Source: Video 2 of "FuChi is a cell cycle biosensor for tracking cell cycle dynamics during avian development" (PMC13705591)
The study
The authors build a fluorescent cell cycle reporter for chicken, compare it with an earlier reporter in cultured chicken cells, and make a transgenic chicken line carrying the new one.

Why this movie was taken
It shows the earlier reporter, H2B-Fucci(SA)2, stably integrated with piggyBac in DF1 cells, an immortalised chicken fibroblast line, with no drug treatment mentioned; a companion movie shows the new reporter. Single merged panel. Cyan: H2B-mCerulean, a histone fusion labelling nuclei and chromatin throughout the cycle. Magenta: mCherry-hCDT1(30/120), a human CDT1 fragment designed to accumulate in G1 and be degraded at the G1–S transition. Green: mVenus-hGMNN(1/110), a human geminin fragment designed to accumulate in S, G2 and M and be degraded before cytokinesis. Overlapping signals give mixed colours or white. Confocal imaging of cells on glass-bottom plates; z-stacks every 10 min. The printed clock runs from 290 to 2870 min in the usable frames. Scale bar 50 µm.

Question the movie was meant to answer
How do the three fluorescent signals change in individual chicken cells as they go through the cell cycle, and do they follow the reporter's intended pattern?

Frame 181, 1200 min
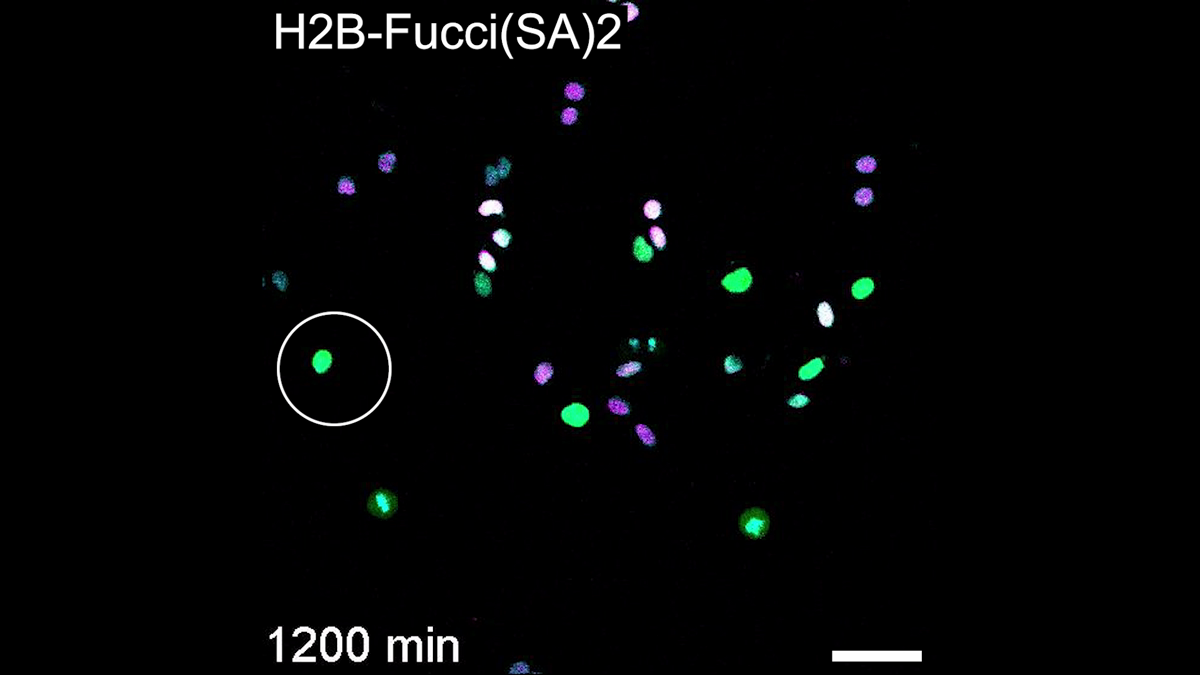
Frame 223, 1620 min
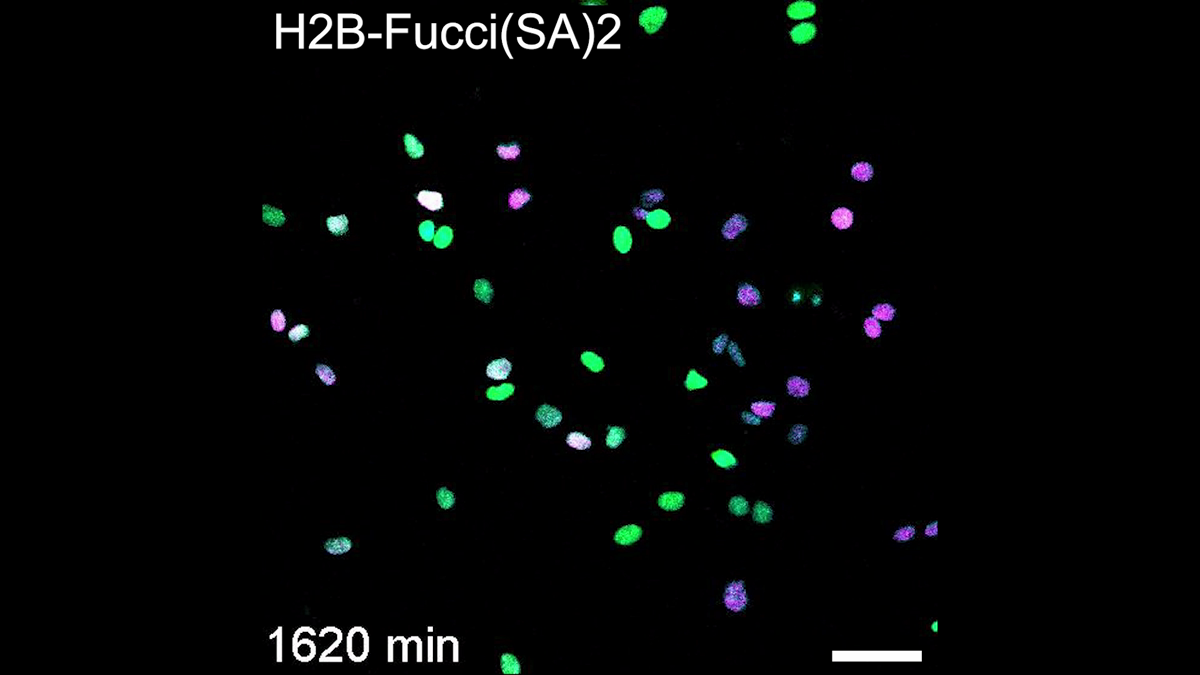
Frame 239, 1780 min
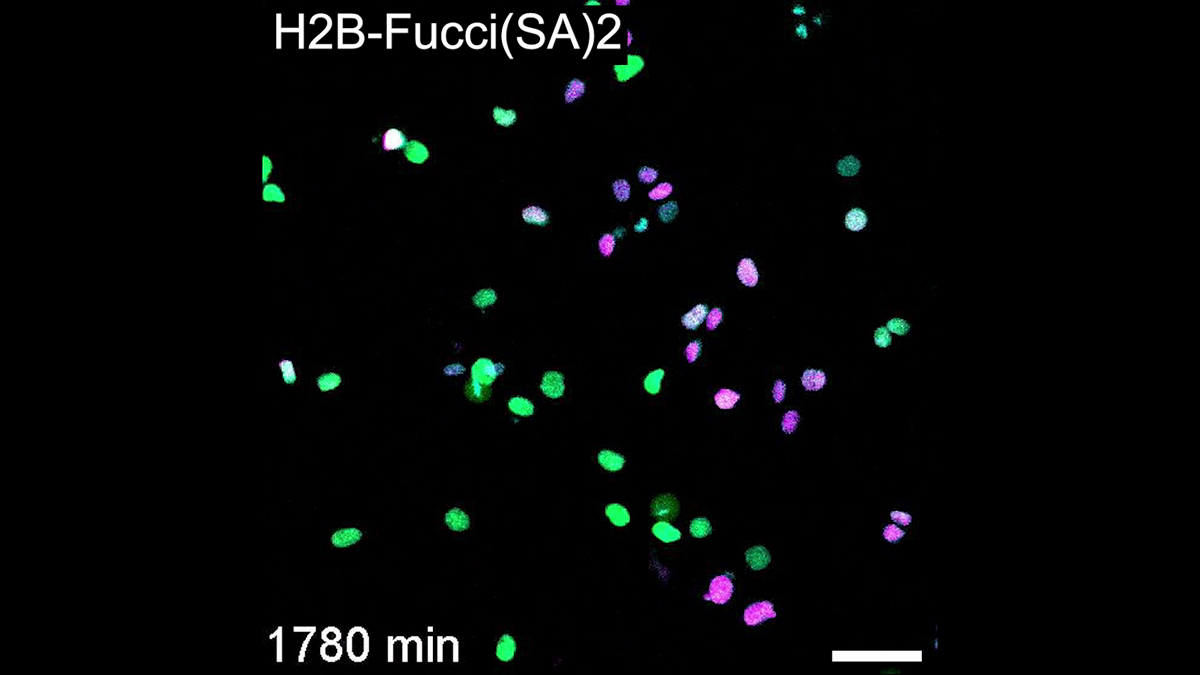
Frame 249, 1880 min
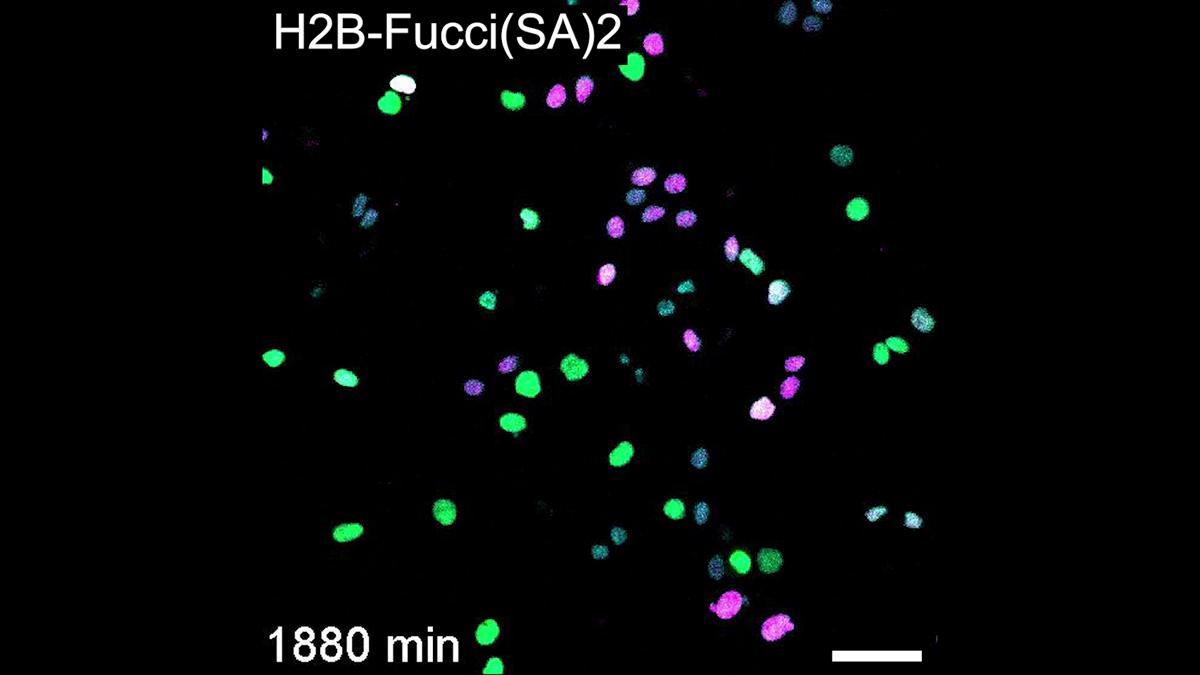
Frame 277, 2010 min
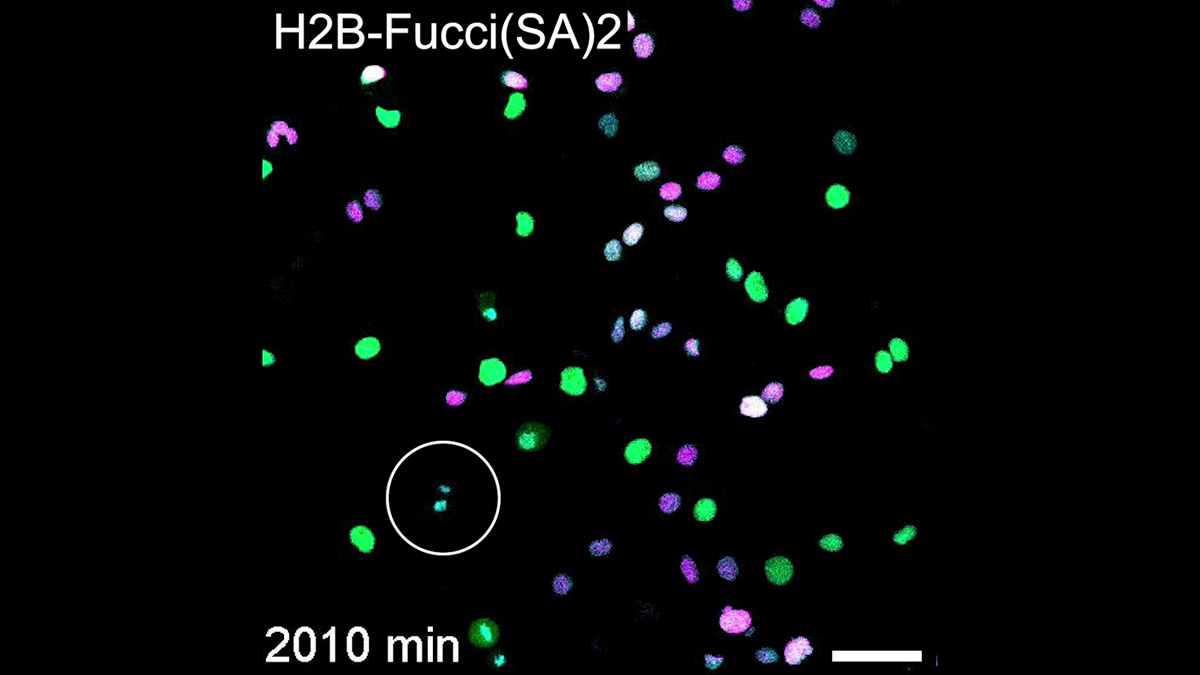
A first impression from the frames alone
One product of the abnormal division loses CDT1 early, idles with weak geminin for about 13 h, then stalls in mitosis and dies. Seen: the nucleus that loses CDT1 ahead of its three neighbours (about 1040-1070 min) can be followed at almost the same place through 1130, 1360, 1550, 1740, 1830 and 1880 as a dim geminin-positive nucleus. At that spot geminin leaves the nucleus by about 1890-1930. Compact chromatin sits at the edge of faint cytoplasmic geminin without separating at 2010, and the notes record it shrinking and fading by 2080. The earlier notes do not connect these two stories. Inference: an aneuploid or under-expressing product of a multipolar division survived one interphase and failed at the next mitosis. In other systems multipolar progeny often die or arrest.

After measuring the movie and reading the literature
Daughter of a four-way division later dies
In one chicken cell family, a cell with two nuclei divided into four nuclei, and one of these switched early to the S/G2 reporter colour, stayed there about 13 hours with a weak signal and little rise in chromatin label, then condensed, released its contents and disappeared without dividing.

The first reader joined two stories at one spot: a nucleus losing CDT1 early after an abnormal division, and a later cell with compact chromatin that never separated. In this one lineage they are the same cell. Held frames were removed. Frame-by-frame and alternate-frame views cover 1040-2070 min, and an independent linker gives one unbroken track from 1230 to 1880 min. The risky stretch, contact with white siblings at 1210-1270 min, is resolved because this nucleus alone lacks CDT1.

The tests that would establish a cause are missing: no spindle, membrane, DNA-synthesis or caspase marker, and my comparison of mitotic durations crashed.

Two geminin-positive nuclei travel side by side from 290 min and round up as one cell at 750 min, so the mother was very probably binucleate. Four nuclei result; two later enter one mitotic sphere together.

The nucleus of interest, D, carried less CDT1 and lost it by about 1070 min, over three hours before the paired siblings. Geminin stayed on for about 13 h, longer than 16 of 16 episodes ending in mitosis (median near 8 h), at roughly two thirds of the usual level. The margin is small: the longest of those is 77 frames against 80, and eight other green runs, some uncertain, last 66 frames or more. D's summed H2B-Cerulean rose by at most about 15%, below 26 of 26 episodes (1.33- to 2.5-fold). Another dim cell also had a long green run and the joint-lowest H2B rise, so low reporter dose is a real alternative to incomplete replication.

Gross aneuploidy is not shown: at 900 min all four products had similar H2B (181-226 units).

The ending is ambiguous. The nucleus shrank by about 30% before geminin spread at 1890 min; compact chromatin then sat at the edge of a small, dim cell and disappeared by about 2070 min. Persistent geminin without anaphase fits mitotic arrest; shrinkage before release fits pyknosis in interphase.

The binucleate sibling rounded up and vanished around 1710 min, possibly dead or detached; the third kept both reporters for many hours.

The source paper uses this movie for CDT1 persistence; nothing on this event was found in the text, S1 Fig or two response files, but Fig 2 was unavailable. In genome-doubled human cells, multipolar division commonly leads to multinucleate daughters, arrest or death (PMC13267767). S1 contains multinucleate DF1 cells, but the sequence was not found there. What is left is one chicken example of a known outcome.

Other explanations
1. Death by mitotic stall (the reader's version), about 45%. For: nuclear geminin becomes cytoplasmic, chromatin is compact for about 2 h, geminin is not destroyed, no anaphase. Against: the nucleus shrank to about 0.7 of its area for 3-4 frames before release, whereas in 55 other green-episode endings the 10th percentile stayed at or above 0.85 until the last two frames (not all 55 endings are verified mitoses). The cell was small and lopsided with no plate.
2. Interphase death with pyknosis and nuclear rupture, about 45%. For: shrinkage and falling geminin before release, peripheral chromatin clump. Against: no fragmentation, and much of the H2B signal was retained until about 2030 min. Needs a spindle, envelope or caspase marker; none exists here.
3. Low reporter dose, about 35% as a contributor (overlaps with the others). For: the other dim cell with enough data (track 49, geminin 74) also had a long green run (61 frames) and the joint-lowest H2B ratio, 1.33, and did not show D's ending at that point. So dimness, long green runs and low H2B rise may go together without death. Against: it does not explain early CDT1 loss or the death.
4. Track swap: under 5% from 1070 to 1880 min.
5. Lifting out of focus rather than dying: about 10% for D; quite possible for B/C.
6. Phototoxicity or H2B-fusion toxicity: not excluded.

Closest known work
Nearest: PMC13267767 (opened), 158 post-whole-genome-duplication HCT116 lineages followed with H2B-mCherry. Multipolar segregation is followed by death or arrest of daughters, only 29.6% of progeny remain viable after one round, daughters often fuse into multinucleate cells, and those that die inherited less chromatin. Same: multipolar-type division, a multinucleate daughter, death in the next cycle. Different: human cells, induced doubling, no Fucci; here D's initial H2B was not low. Left as new: one spontaneous chicken DF1 example with Fucci timing. PMC6721694 (opened at passages): heat-stressed cancer cells become polyploid by cytokinesis failure or fusion and divide multipolarly; it also cites binucleate HeLa cells giving three or four daughters. PMC3208627 and PMC5355243 (abstracts only): multipolar mitosis in tetraploid or binucleate cells. No chicken or DF-1 case was found in two searches, which is not proof of absence.

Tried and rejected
First automatic track of D jumped to siblings and was discarded. Anchored and colour-cost tracking plus frame-by-frame views were used instead. An automatic search for other long-lived compact H2B objects returned none, including D itself, so it failed its positive control and is not used. The all-mitosis cytoplasmic-geminin duration test crashed and could not be rerun within the call limit. H2B in white nuclei is unreliable because blue saturates, so A's chromatin content was not interpreted. Automatic green-phase durations contain some swaps and are only a rough range.

